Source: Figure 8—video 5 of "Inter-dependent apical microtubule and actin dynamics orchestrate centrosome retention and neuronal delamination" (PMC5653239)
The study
The authors use live imaging of chick embryo spinal cord slices to ask how actin, microtubules and the centrosome behave when newborn neurons detach from the ventricular (apical) surface of the neuroepithelium, and what drugs acting on the cytoskeleton do to this.

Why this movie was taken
It is the vehicle control (DMSO only) for slices treated with taxol, which stabilises microtubules; a companion movie shows ML-7, which inhibits acto-myosin constriction. Chick neural tubes were electroporated with pCIG-Neurog2, which promotes neuronal differentiation and labels the nucleus (green), GFP-GPI (cell membrane, green) and PACT-TagRFP (centrosome, red). Nucleus and membrane therefore share one colour. Frames are maximum intensity projections of deconvolved wide-field z-stacks of a transverse slice cultured at 37°C, acquired every 10 min; the printed clock runs from 0 to 350 min. Some file frames are repeats. No scale bar or orientation label is visible in the two frames checked.

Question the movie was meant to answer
In control medium, what do the cell process and the centrosome do over about 6 h?

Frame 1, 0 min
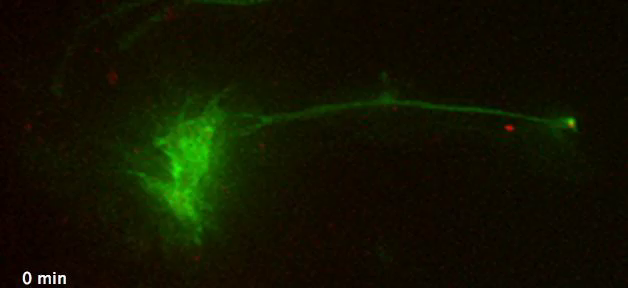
The cell is a newborn spinal cord neuron that has moved its soma to the basal side but still appears tethered to the ventricular surface by a long, thin apical process. That orientation is inferred, since the frame carries no label: PACT-TagRFP marks a centrosome within the slightly widened far tip, where the centrosome sits in attached neuroepithelial cells, organising the primary cilium beneath a ring of N-cadherin junctions and acto-myosin. A second PACT spot lies just off the process and probably belongs to a neighbour whose membrane is unlabelled.

GFP-GPI shows a broad soma bristling with fine protrusions, several pointing away from the process, as expected of a neuron exploring its basal surroundings, perhaps before axon outgrowth. The nucleus cannot be separated from the membrane here. The process is continuous and gently bowed with a small side protrusion midway, so nothing shows that detachment has begun.

Earlier work in chick spinal cord found that delaminating neurons constrict acto-myosin near the tip, shed the apical membrane with most of the ciliary membrane, and withdraw the process while keeping the centrosome; a small ciliary remnant usually stays at the withdrawing tip and regrows into a cilium [PMC7252506]. This DMSO control tests whether the tip lets go, and whether the centrosome travels with the retreating process, when microtubules can still remodel normally.

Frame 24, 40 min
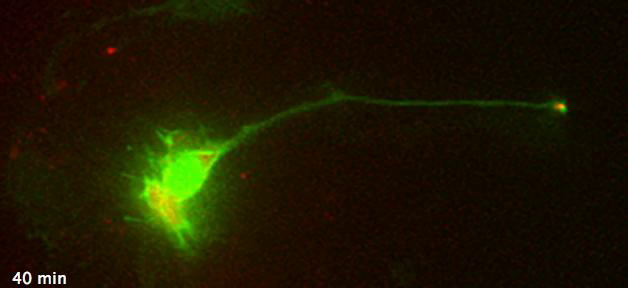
The neuron stays tethered while its soma reorganises: the apical process is unbroken at 40 min and its tip, still carrying the PACT-marked centrosome, has barely moved. The mid-process protrusion shifts toward the soma mostly in the first 20 min and then nearly stops, so the segment beyond it lengthens by about a fifth and straightens. Membrane may be sliding somaward, or the soma may be pulling on an anchored tip; the straightening fits tension but does not prove it. The apical end-foot flares around the centrosome between 10 and 30 min and looks compact again at 40 min, so it is fluctuating in shape and apical constriction is not established.

The soma rounds up around a smooth oval nucleus, now distinguishable, and tapers directly into the process. Fine protrusions persist on its basal side, so exploration continues. Diffuse PACT signal rises in the basal cytoplasm, probably overexpressed, unbound reporter, though bleed-through or display scaling could contribute; it is not a relocated centrosome, which remains at the tip.

The extra PACT spot beside the process vanished by 10 min without disturbing the tip, supporting its assignment to a neighbour.

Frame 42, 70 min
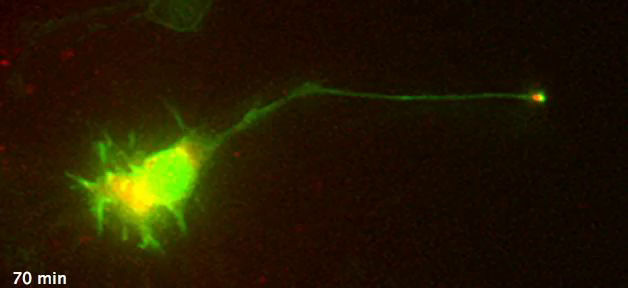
The neuron is still tethered at 70 min, and the centrosome remains in its apical tip: PACT sits just inside a cap of GFP-GPI-labelled membrane. The tip moves toward the soma between 60 and 70 min, but the mid-process protrusion and a neighbouring cell move the same way. The tip-to-protrusion length holds, so tissue shift or drift explains this better than release and withdrawal.

The process bows by 60 min and straightens by 70 min, which weakens my earlier idea of steadily building tension. Its soma-side segment thickens into a small swelling, perhaps membrane or cytoplasm moving along it.

Most of the activity is basal. Filopodia-like protrusions extend and disappear within 10 min, and the basal cytoplasm swings from the soma's flank to lie nearly opposite the process. This suggests actin-driven exploration while the cell stays attached, without one protrusion yet established as an axon. Diffuse PACT signal keeps rising there, probably unbound reporter.

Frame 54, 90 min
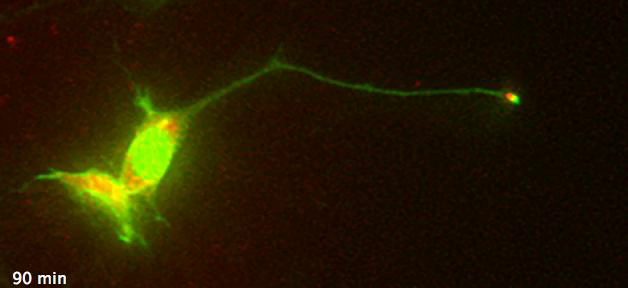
The neuron remains tethered while its basal side switches from scattered exploration to a more polarised shape. Between 70 and 80 min, most of the fine protrusions around the soma disappear and the basal cytoplasm spreads into two arms. At 90 min one arm persists as a tapered, cytoplasm-filled extension. The other has shortened, though it keeps a ragged tip. Probably actin protrusion is being concentrated at a few sites, with microtubules entering the favoured arm. It could be an axon precursor, but 20 min is too short to say.

The nucleus becomes a longer oval, set off from the arms by a narrow waist, with diffuse PACT signal at both its ends. The compact centrosome stays in the apical tip, so these arms form without it nearby.

The tip again moves somaward, but the neighbour shifts similarly and the tip-to-protrusion segment keeps its length, so release is not indicated. That segment now undulates, again arguing against sustained tension, and the soma-side swelling proved transient, gone by 80 min.

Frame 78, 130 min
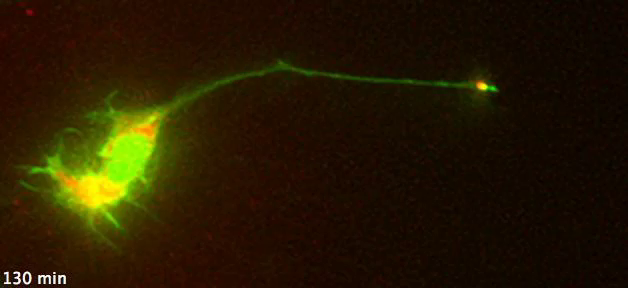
The neuron abandons its polarised arm and returns to broad exploration while still tethered. The favoured arm persists to 110 min, then its cytoplasm is drawn back toward the nucleus by 120 min. By 130 min a broad basal mass with many fine protrusions remains, so my suggestion of an axon precursor is not borne out so far. Zebrafish spinal neurons similarly extend two basal protrusions while still attached apically, and usually retract them before the apical process detaches and an axon forms [PMC6584357]. The arms here may be a shorter-lived equivalent, although those in zebrafish run along the body axis and these lie within a transverse slice.

The tip-to-protrusion segment shortens steadily and straightens, but the soma-side segment lengthens, so the soma-to-tip distance hardly changes. This argues against withdrawal: the protrusion's position along the process is shifting, perhaps because it adheres locally while soma and tip move together, or because membrane is redistributing. It also makes the protrusion a poor fixed landmark for my earlier length checks.

At the tip, narrow membrane now extends farther beyond the PACT-marked centrosome than at 90 min, clear from 100 min and longest at 130 min. This could be early apical constriction ahead of abscission, or merely a change in tip orientation; no separation is visible.

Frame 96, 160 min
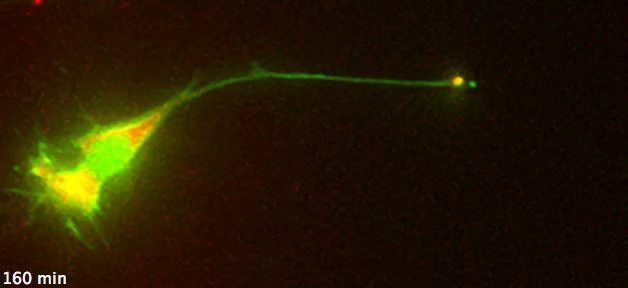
The neuron appears to start shedding its apical tip. At 130 min a narrow bridge of GFP-GPI membrane still runs beyond the centrosome to a small terminal particle. By 140 min that bridge is no longer detectable, and a separate membrane dot persists through 160 min. This supports my earlier guess of constriction ahead of abscission: acto-myosin has probably pinched the membrane distal to the centrosome, because PACT stays on the process side, as in earlier work where the apical membrane and most of the ciliary membrane are lost.

Withdrawal has not clearly followed. The gap does not widen after 140 min, and dot, tip, mid-process protrusion and soma all shift basally, the first three by similar amounts, so a thread too thin to detect may still join them, or the tissue is drifting. The tip-to-protrusion segment has also stopped shortening.

Meanwhile the soma lengthens along the process axis. PACT-containing cytoplasm fills its tapering apical side, and a waist separates nucleus from basal cytoplasm. Two basal protrusions at 150 min are shortened by 160 min, so no axon is established.

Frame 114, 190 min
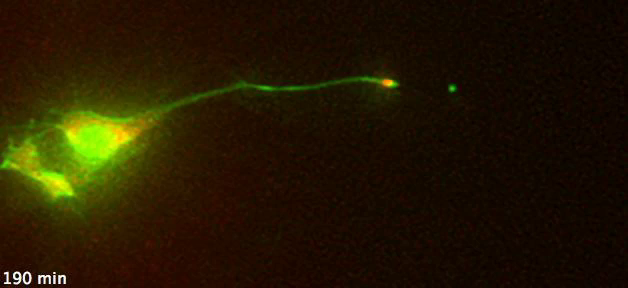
The neuron has let go of its apical remnant and is withdrawing, carrying its centrosome with it. The tip starts to leave the membrane dot by 170 min, and the gap widens at every time point to 190 min. The dot drifts somewhat basally but far less than the tip, and the tip-to-soma distance falls steadily, so tissue drift cannot explain the separation. My suggested hidden thread, if it exists, no longer holds them together. The compact PACT focus stays at the leading end with a little membrane beyond it, as expected if abscission occurred distal to the centrosome.

Shortening is concentrated between tip and mid-process protrusion. That segment is straight until 180 min, then undulates at 190 min, suggesting slack after release rather than simple pulling from the soma. Microtubule remodelling probably accompanies retraction, but is unlabelled.

Basally, cytoplasm spreads into a flattened band joined to the rounder nuclear region by thin strands and a faint sheet, perhaps an exploratory lamella; no axon is established.

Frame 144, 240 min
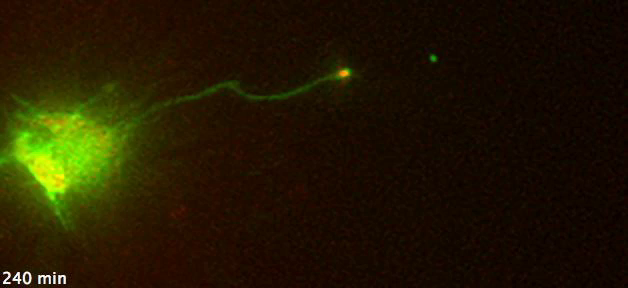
The neuron's withdrawal pauses, reverses briefly, then resumes. From 190 to 200 min the tip moves back toward an almost stationary membrane remnant and away from the soma while the process straightens, so the process itself unbends or re-extends. The gap narrows further by 210 min, but mainly because the remnant shifts, partly toward the soma and partly sideways, while the tip is already edging somaward again. The gap then widens from 220 min, fastest between 230 and 240 min, while the remnant moves less. No membrane is detectable across the gap, so recoil of an unseen elastic thread is only a guess; taking up the slack seen at 190 min would account for the reversal without one.

The PACT-marked centrosome stays at the tip throughout. The process is kinked by 240 min, suggesting slack rather than traction from the soma. The kink's position also shifts too much to be a fixed landmark.

Basally, the nuclear region closes on the band of cytoplasm after 210 min until the two lie against each other at 240 min; the band remains distinct as a patch of stronger diffuse PACT signal. This resembles nucleokinesis, with the nucleus following leading cytoplasm, although the nuclear outline blurs under overlapping or defocused signal. Protrusions continue without an established axon.

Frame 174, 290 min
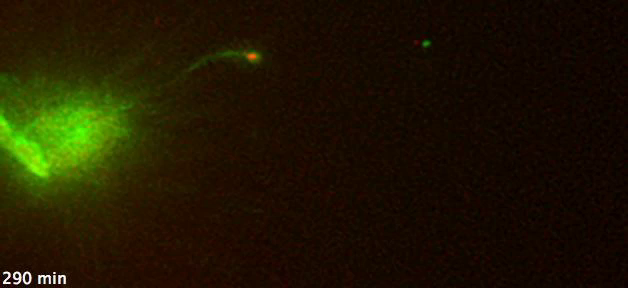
The neuron now withdraws its apical process in a sustained retreat, taking the centrosome with it. The gap between tip and membrane remnant widens at every time point and roughly doubles, fastest between 250 and 270 min and slowing by 290 min, while the remnant moves far less than the tip. Tip-to-soma distance falls by nearly half with the soma almost stationary, so this is real process shortening. A short, faint GFP-GPI thread trails beyond the centrosome at 270 min and is gone by 280 min, when the visible membrane again ends close to the centrosome. It could be membrane left stretched behind the fast retreat, and it does not stop it.

The 240 min kink smooths out, but the process stays curved rather than taut, so shortening probably involves local microtubule and membrane remodelling besides any pull from the soma. The soma-side segment fades at times, probably from defocus, since it reappears at 280 min.

Basally, cytoplasm condenses into a sharp-edged band oblique to the process and reaching out of view. It may be a leading process or early axon, but its end is unseen. Band and nuclear region stay side by side as distinct compartments.

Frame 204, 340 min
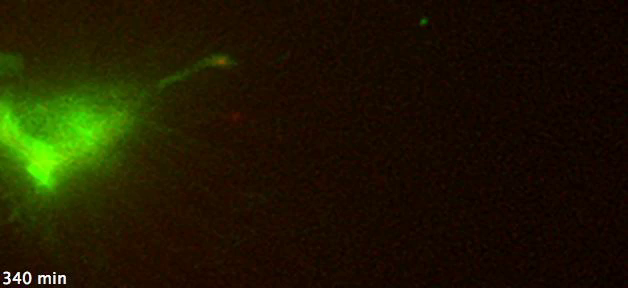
The neuron's retreat reverses sharply, then its centrosome travels somaward while the membrane tip continues the other way. The centrosome comes still nearer the soma by 300 min, then moves back apically by 310 min, about a tenth of the original process length and the largest reversal so far, as the process appears thicker and continuous with the tapered soma. The soma hardly shifts, so the process has probably re-extended and carried the centrosome with it; a process tilted in depth and returning to the imaged volume could look similar.

From 310 to 330 min PACT retreats past its 290 min position, while a fine GFP-GPI thread beyond it lengthens until it spans about half the distance to the remnant, without visibly reaching it. These opposite movements uncouple the centrosome from the membrane tip. The centrosome is therefore probably moving within the process, perhaps drawn by microtubule-based forces, while actin-driven extension or residual membrane coming into view forms the thread.

By 340 min only a faint, isolated streak of the thread remains; it may have retracted, but the soma-side segment fades too and the PACT focus has lost over half its brightness, so defocus is plausible.

Basally, the oblique band thickens and broadly joins the nuclear region. Short protrusions form at their junction from 310 to 330 min, but none is established as an axon.

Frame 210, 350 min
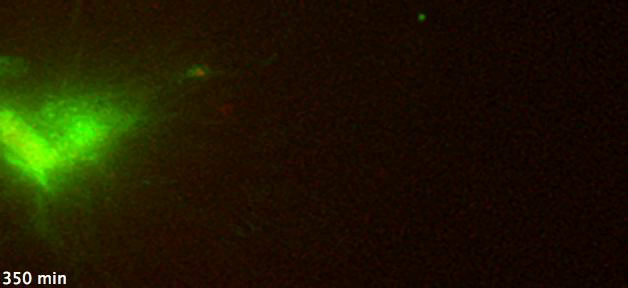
The neuron makes another step in withdrawal: its PACT-marked centrosome moves closer to the soma in 10 min, at roughly half the fastest pace seen earlier, while the membrane remnant barely shifts. The separation between them therefore grows. The GFP-GPI membrane around the centrosome shrinks to a short swelling, and the soma-side process becomes almost undetectable, through thinning or defocus rather than demonstrable loss. Faint membrane still trails beyond the centrosome, with a dim streak farther toward the remnant that has itself shifted somewhat somaward since 340 min. So part of the thread persists, and the centrosome is moving ahead of residual membrane, probably through microtubule-based forces.

Basally, the oblique band broadens as its diffuse PACT signal rises, and a faint extension leaves its far corner. It could be a new protrusion, but one frame cannot establish an axon.

Over about 6 h in DMSO, the neuron sheds a membrane fragment, then shortens its process intermittently while keeping the centrosome, which has roughly a quarter of the original process length still to cover when the movie ends.

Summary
A newborn neuron has to let go of the ventricular surface before it can settle basally. This one keeps its centrosome at the tip of a long apical process for more than two hours, while its soma extends and withdraws protrusions basally. A two-armed shape at 90 min is lost by 130 min, so no stable axon is established then.

Membrane beyond the centrosome draws out into a narrow bridge from 100 to 130 min. By 140 min the bridge stops being detectable, leaving a separate membrane dot. This fits the apical abscission described earlier in chick spinal cord, probably driven by acto-myosin, which is unlabelled here. The tip leaves the dot from 170 min, moves back toward it between 190 and 200 min, then retreats steadily from 220 to 300 min. The PACT-marked centrosome travels with it. Between 300 and 310 min the centrosome moves back apically by about a tenth of the original process length, then goes somaward while a thin membrane thread extends the opposite way. At 350 min it has covered roughly three-quarters of the way to the soma but has not entered it.

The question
In control medium, the neuron sheds a small membrane fragment from its apical end, then shortens its process intermittently and keeps its centrosome. The 0 and 90 min frames show attachment, 160 min the separate fragment, 290 min sustained withdrawal, and 350 min the centrosome still short of the soma. Because the fragment stays behind, drift alone cannot explain the separation.

The movie answers clearly for the centrosome's overall course, but only partly for the process: its soma-side segment fades late, the true membrane tip becomes uncertain after 310 min, and arrival at the soma is not seen. It shows one cell, and cannot reveal what microtubules or acto-myosin contribute without the drug-treated movies.

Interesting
First, withdrawal is not one-way: the tip moves back slightly at 190 to 200 min and the centrosome much further at 300 to 310 min. The first coincides with the process straightening, so slack may simply be taken up; no membrane is detectable in the gap, so recoil of a hidden thread is a guess. The second may be re-extension, or a process tilted in depth coming back into the imaged volume. The movements are fairly certain, their causes are not. Deeper stacks at shorter intervals with a brighter membrane marker, and laser cutting of the gap, would separate these.

Second, from 310 to 330 min the centrosome moves somaward while the membrane end moves toward the remnant. It may be pulled along microtubules, perhaps by dynein, while membrane lags or extends. I am moderately sure, because the PACT focus dims and defocus affects the thread. Imaging EB3 comets with PACT, with and without dynein inhibition, would test this.

Third, basal arms form and collapse while the centrosome stays apical, and the arms are lost just before the apical bridge breaks. Zebrafish spinal neurons also extend two transient basal protrusions and usually retract them before apical detachment [PMC6584357], so these arms may be a similar step rather than a failed axon. The order is clear in this cell, but a causal link, and independence from the centrosome, are guesses. Laser ablation of the centrosome, with labelled actin and microtubules and longer imaging for an axon, would test the latter.

